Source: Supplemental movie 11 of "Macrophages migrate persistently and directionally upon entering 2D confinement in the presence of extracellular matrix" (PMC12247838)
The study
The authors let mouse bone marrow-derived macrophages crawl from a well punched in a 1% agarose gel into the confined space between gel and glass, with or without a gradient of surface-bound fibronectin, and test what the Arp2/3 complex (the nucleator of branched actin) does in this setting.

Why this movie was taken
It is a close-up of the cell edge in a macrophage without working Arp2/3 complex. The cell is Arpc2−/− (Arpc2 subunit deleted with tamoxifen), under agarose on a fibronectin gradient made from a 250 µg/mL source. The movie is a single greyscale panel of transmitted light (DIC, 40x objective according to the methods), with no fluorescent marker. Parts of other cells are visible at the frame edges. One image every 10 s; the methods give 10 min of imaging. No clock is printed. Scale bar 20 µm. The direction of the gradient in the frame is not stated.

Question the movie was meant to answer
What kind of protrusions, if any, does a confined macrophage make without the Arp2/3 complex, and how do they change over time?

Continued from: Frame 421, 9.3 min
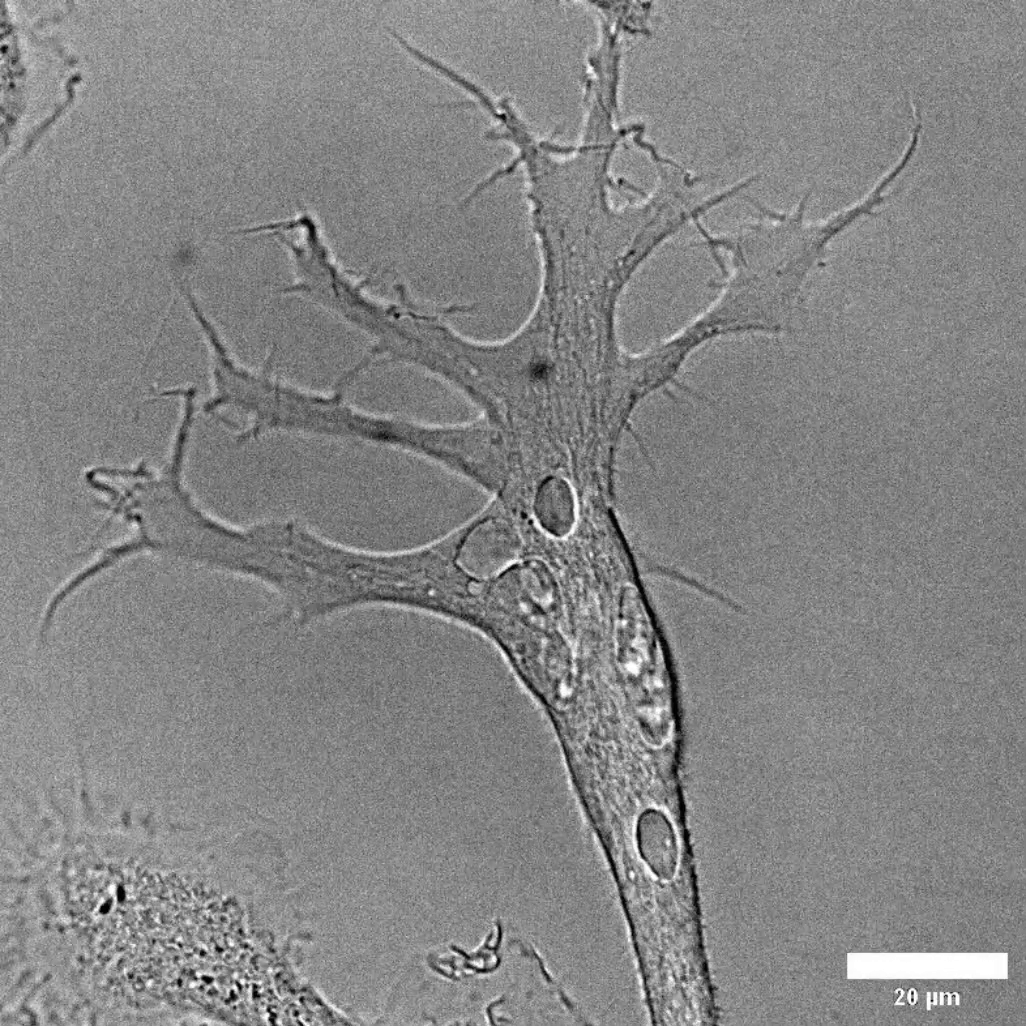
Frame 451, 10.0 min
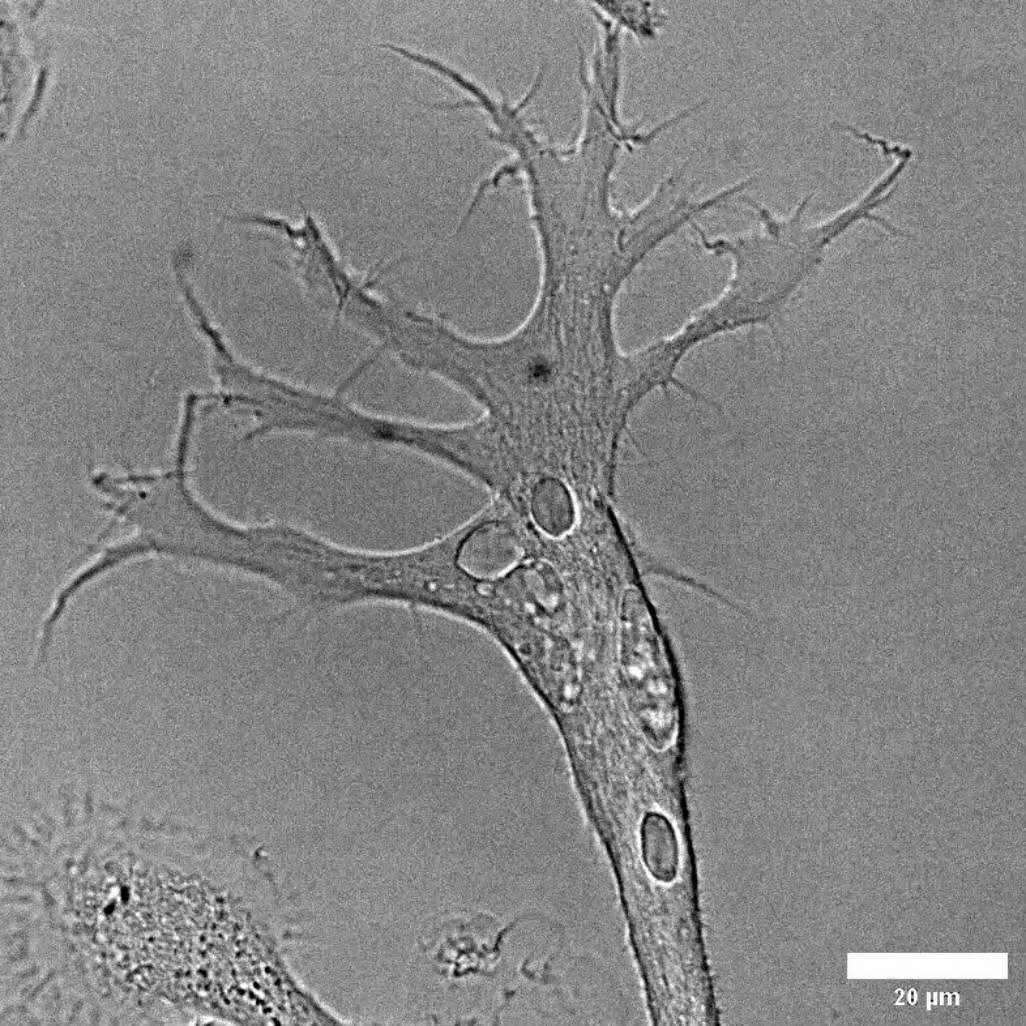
The macrophage ends as it has behaved throughout, rebuilding spikes while its arms and cell body stay put. The outermost arm's long spike folds backward within about 20 s, and the part beyond the hinge crumples, so its recovery at 9.3 min was temporary. On the distal front the looped strand disappears and a straight spike of about 10 µm takes its place. The middle arm's tip gains about 4 µm, probably by continued unbranched filament assembly.

The cytoplasm keeps yielding: the lowest arm's pointed underside corner draws in by 9.9 min, leaving faint strands, probably retraction fibres after adhesion released. That arm's upright spike, which had let go of the middle arm at about 9 min, bends at its tip and seems to touch it again.

The nuclei again shift by less than 1 µm. Without Arp2/3, this cell assembles abundant filopodia-like spikes, but over ten minutes none develops into a lasting lamellipodium. The neighbour beside the trunk again shows rounded, thin margins with crumpled folds, but its genotype remains unknown.

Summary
Macrophages usually spread with Arp2/3-branched lamellipodia, while integrins anchor the cell and myosin pulls. This Arpc2−/− cell instead carries branching arms tipped with filopodia-like spikes from 0.0 min. Spikes elongate within about a minute, one by about 9 µm before 4.0 min. Formins or Ena/VASP probably build them; in fibroblasts, losing Arp3 raises FMNL2/3 formins and filopodia number (PMC7882613). Many spikes then kink, fold or collapse, from the first minute on (0.7, 4.3, 7.8, 9.7 min), probably where compression or rearward pull meets weak adhesion, although bending need not end growth.

The arms shift little from minute to minute, but the cytoplasm retreats cumulatively. Two enclosed gaps between the distal arms merge by 2.7 min, the central distal lobe narrows from roughly 16 to 11 µm by 10.0 min, and the trunk loses about a fifth of its width. Tension unopposed by branched actin could explain this. The left nucleus ends nearly 3 µm closer to the arms while the right one, after an early advance, ends about 1 µm behind its start. The two slide past each other, and the cell body makes no clear forward movement.

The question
The confined cell makes long, often branched, filopodia-like spikes on slender arms, with thin cytoplasm between them but no lasting lamellipodium. Spikes grow, swing, kink and collapse over one to a few minutes, while the webs between arms recede. In Arp3-deficient fibroblasts, cytoplasm advances between filopodia during spreading (PMC7882613); here a brief widening of the lowest arm's tip at 6.7 min was not sustained. The frames at 0.0, 2.7, 5.3, 8.0 and 10.0 min show this.

The movie answers clearly for this cell's protrusion shapes and turnover, but only partly overall. It shows one cell for ten minutes, without a confirmed Arp2/3-positive control, an actin marker or a stated gradient direction. It therefore cannot identify the nucleator, prove Arp2/3 loss as the cause, or test haptotaxis. The neighbour's smooth domes, which swell by 5-6 µm in under a minute and crumple, may be lamellipodial sheets or blebs, so they are not a control.

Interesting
1. One distal spike reaches a neighbouring cell by about 4.8 min and spans the gap in every later image, while most free spikes turn over. Another, from the lowest arm, reaches the middle arm by 6.7 min, lets go at about 9 min and touches it again by 10.0 min. Contact with a neighbour may stabilise a spike. The persistence is clear; confidence in true adhesion is low to moderate, because overlap is possible. Membrane labels in two colours, many contacts and cutting the process with a laser would test attachment and tension.

2. Kinked spikes keep straight segments and can partly recover (8.0-9.3 min), though that one folds again by 9.7 min, suggesting local yielding of stiff bundles. The kinking is clear; its cause is uncertain. Imaging LifeAct with fascin and paxillin, at different agarose stiffnesses and with myosin II inhibited, would separate compression, pulling and adhesion failure.

3. The inclusion beside the left nucleus changes from angular to oval and its bright rim fades to about half, while the other two keep theirs, so focus drift alone is an unlikely cause. It may be a deformable vacuole that is flattening, perhaps from macropinocytosis, or an opening through the cell. Confidence in its identity is low. Fluorescent dextran, a membrane dye and confocal sections would distinguish these.

